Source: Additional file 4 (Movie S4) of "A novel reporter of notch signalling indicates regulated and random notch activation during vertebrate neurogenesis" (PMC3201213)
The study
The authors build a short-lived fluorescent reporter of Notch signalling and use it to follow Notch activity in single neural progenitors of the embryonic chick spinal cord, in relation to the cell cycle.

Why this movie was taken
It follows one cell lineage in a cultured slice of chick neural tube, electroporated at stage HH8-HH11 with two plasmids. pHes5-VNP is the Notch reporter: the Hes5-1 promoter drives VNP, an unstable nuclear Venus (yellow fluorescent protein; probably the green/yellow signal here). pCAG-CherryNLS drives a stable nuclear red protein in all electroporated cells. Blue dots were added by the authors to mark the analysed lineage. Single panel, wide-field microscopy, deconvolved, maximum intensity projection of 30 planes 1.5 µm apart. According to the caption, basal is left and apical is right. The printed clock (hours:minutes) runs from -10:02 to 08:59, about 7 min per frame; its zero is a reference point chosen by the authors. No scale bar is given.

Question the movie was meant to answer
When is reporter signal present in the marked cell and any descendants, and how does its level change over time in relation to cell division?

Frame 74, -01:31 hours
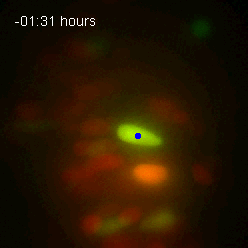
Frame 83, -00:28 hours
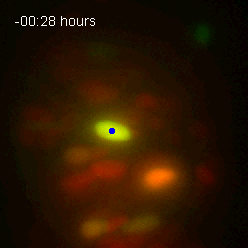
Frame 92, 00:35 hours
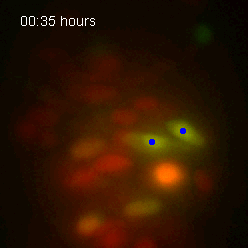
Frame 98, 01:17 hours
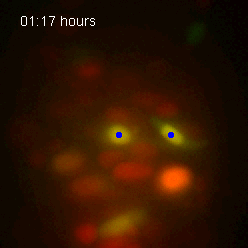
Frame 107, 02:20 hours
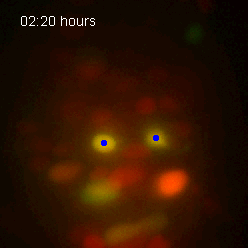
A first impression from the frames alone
Nuclear proteins escape while the nucleus is still away from the apical side, and the fast apical run follows. Seen: at frame 84 nuclear VNP drops and the basal process lights up in continuity with the nucleus before the nucleus has moved. Within about 14 minutes the contents are a round body near the apical side, which cleaves by frame 89. The CherryNLS-poor cell dims and fills a long process extending basally and apically (frames 137-140) before its contents gather apically. Established: progenitor nuclei usually approach the apical surface during G2, and NLS proteins spread when the envelope opens. Inference: in these cells the last leg may be a mitotic cell-body movement driven by rounding or cortical contraction, not transport of an intact nucleus. Two lineages show the same order, but frames are 7 minutes apart and no envelope or membrane marker is present.

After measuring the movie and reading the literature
Nuclear contents spill before the final apical shift
In five of five measured dividing cells of chick spinal cord slices, proteins held in the nucleus spilled out before the dividing cell rounded up; three cells then shifted clearly towards the inner surface where cells divide, but only one travelled far.

A test that the mechanism needs could not be run: these movies have no envelope, chromatin, membrane or actin marker and no drug treatment. What drives the last apical leg is therefore untested.

A neural progenitor carries its nucleus to the apical surface to divide. Does it arrive intact, or has mitosis begun on the way? Nuclear label fell before rounding, in a frame with no apical displacement, in 5 of 5 measured cells: two in this movie and the marked cells of S6, S8 and S10. A clear apical shift of at least 20 pixels followed in 3 of 5. Only one cell moved more than a nuclear length.

That one is the marked progenitor. At frame 84 VNP falls by a fifth (240 to 192), CherryNLS falls too, and the basal process brightens while the nucleus stays put. In the next three frames the contents move about 70 pixels apically, become round and then cleave. Static references exclude drift.

Several measurements weaken the reading. Release at frame 84 is partial; it deepens at frame 85, when the body is already moving. The process held faint VNP for about 100 minutes before, and CherryNLS is not clearly seen in it. The nucleus had slid basally by about 38 pixels in the preceding hour, so it began unusually far out. The second cell fills from base to apex at frame 138, but from its last intact nucleus to the round body it gains only about 23 pixels, and it was already moving apically. In S10 the marked nucleus travelled apically intact, then released near its division site; the S6 cell also hardly moved.

The best account is envelope opening at mitotic entry, at a distance from the apical surface that varies between cells. Rounding or cortical contraction may carry the body the rest of the way, but microtubule transport is not excluded. Damage is unlikely, because the cells divide and daughters regain nuclear label.

The source paper plots the intensity dip at mitosis (Figure 6A'); its hourly panels skip the release, and the passages I read do not discuss it. The biology is known. The vinculin paper, the nearest I opened, says that in chick neural tube mitosis begins just short of the apical surface, and that envelope breakdown without rounding occurs under cytochalasin B. It cites Spear and Erickson 2012, whose title calls apical movement a two-step process; I could not open that paper. Left over is the spread in distance, from five cells, and one long run.

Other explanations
1. Microtubule/dynein transport of chromatin continues while the envelope opens, so the leak is incidental: about 0.35 as the mover, not excluded; the second cell's prior apical motion fits it. 2. Cytoplasm or label flows apically before the chromatin: not excluded, about 0.1, needs a chromatin marker. 3. Import failure or light damage with intact envelope: about 0.04; against, division and nuclear re-import follow. 4. Drift, focus or bleaching: about 0.03; against, static references and roughly stable VNP total. 5. VNP already in the basal process: true as background from about f70; does not explain the f84 jump or the nuclear fall. 6. Overlap with another labelled cell in f137-140: about 0.07; against, the nucleus vanishes as the process fills.

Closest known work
Nearest paper OPENED: PMC10609122, vinculin in chick neural tube. It states, citing Spear and Erickson 2012, that mitosis starts slightly before the apical surface, near the apical pole, when the internalised centrosome reaches the nucleus; and that with cytochalasin B envelope breakdown begins but cells do not round, with ectopic mitoses near the apical pole. Same tissue and order; differs in that it gives no label-release time course. Left as new: only the cell-to-cell spread of distance at release, from 5 cells.
PMC3935435, Spear and Erickson 2012, 'Apical movement during interkinetic nuclear migration is a two-step process': NOT opened (not in the collection). From memory of the abstract only: chick slices and mouse cortex, mitosis starts away from the apical surface and the cell rounds up to it by actin. A lead, not a test.
PMC7342018 (opened): fly wing disc, apical movement coincides with rounding; says vertebrate apical movement precedes rounding.
PMC2791877 (opened): zebrafish retina, rapid premitotic apical movement; passages returned do not time it against envelope opening.
PMC5931692, PMC6957215 (opened): only cite Spear and Erickson in the passages returned. PMC3357188: not available.

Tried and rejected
Drift and repeated frames: rejected. Bleaching or focus: unlikely. 'Process lights up only at f84': rejected in its strong form. The second cell's centroid run from x=94 as cell movement: rejected, mostly label regathering. 'Two lineages show the same long run': rejected, the second cell's net shift is about 23 px. Automatic tracks of the S10 neighbour and of two nuclei beside the marked cell jumped to other cells and were not used. Process readings at columns 75-85 before f84 came from a neighbour and were ignored.

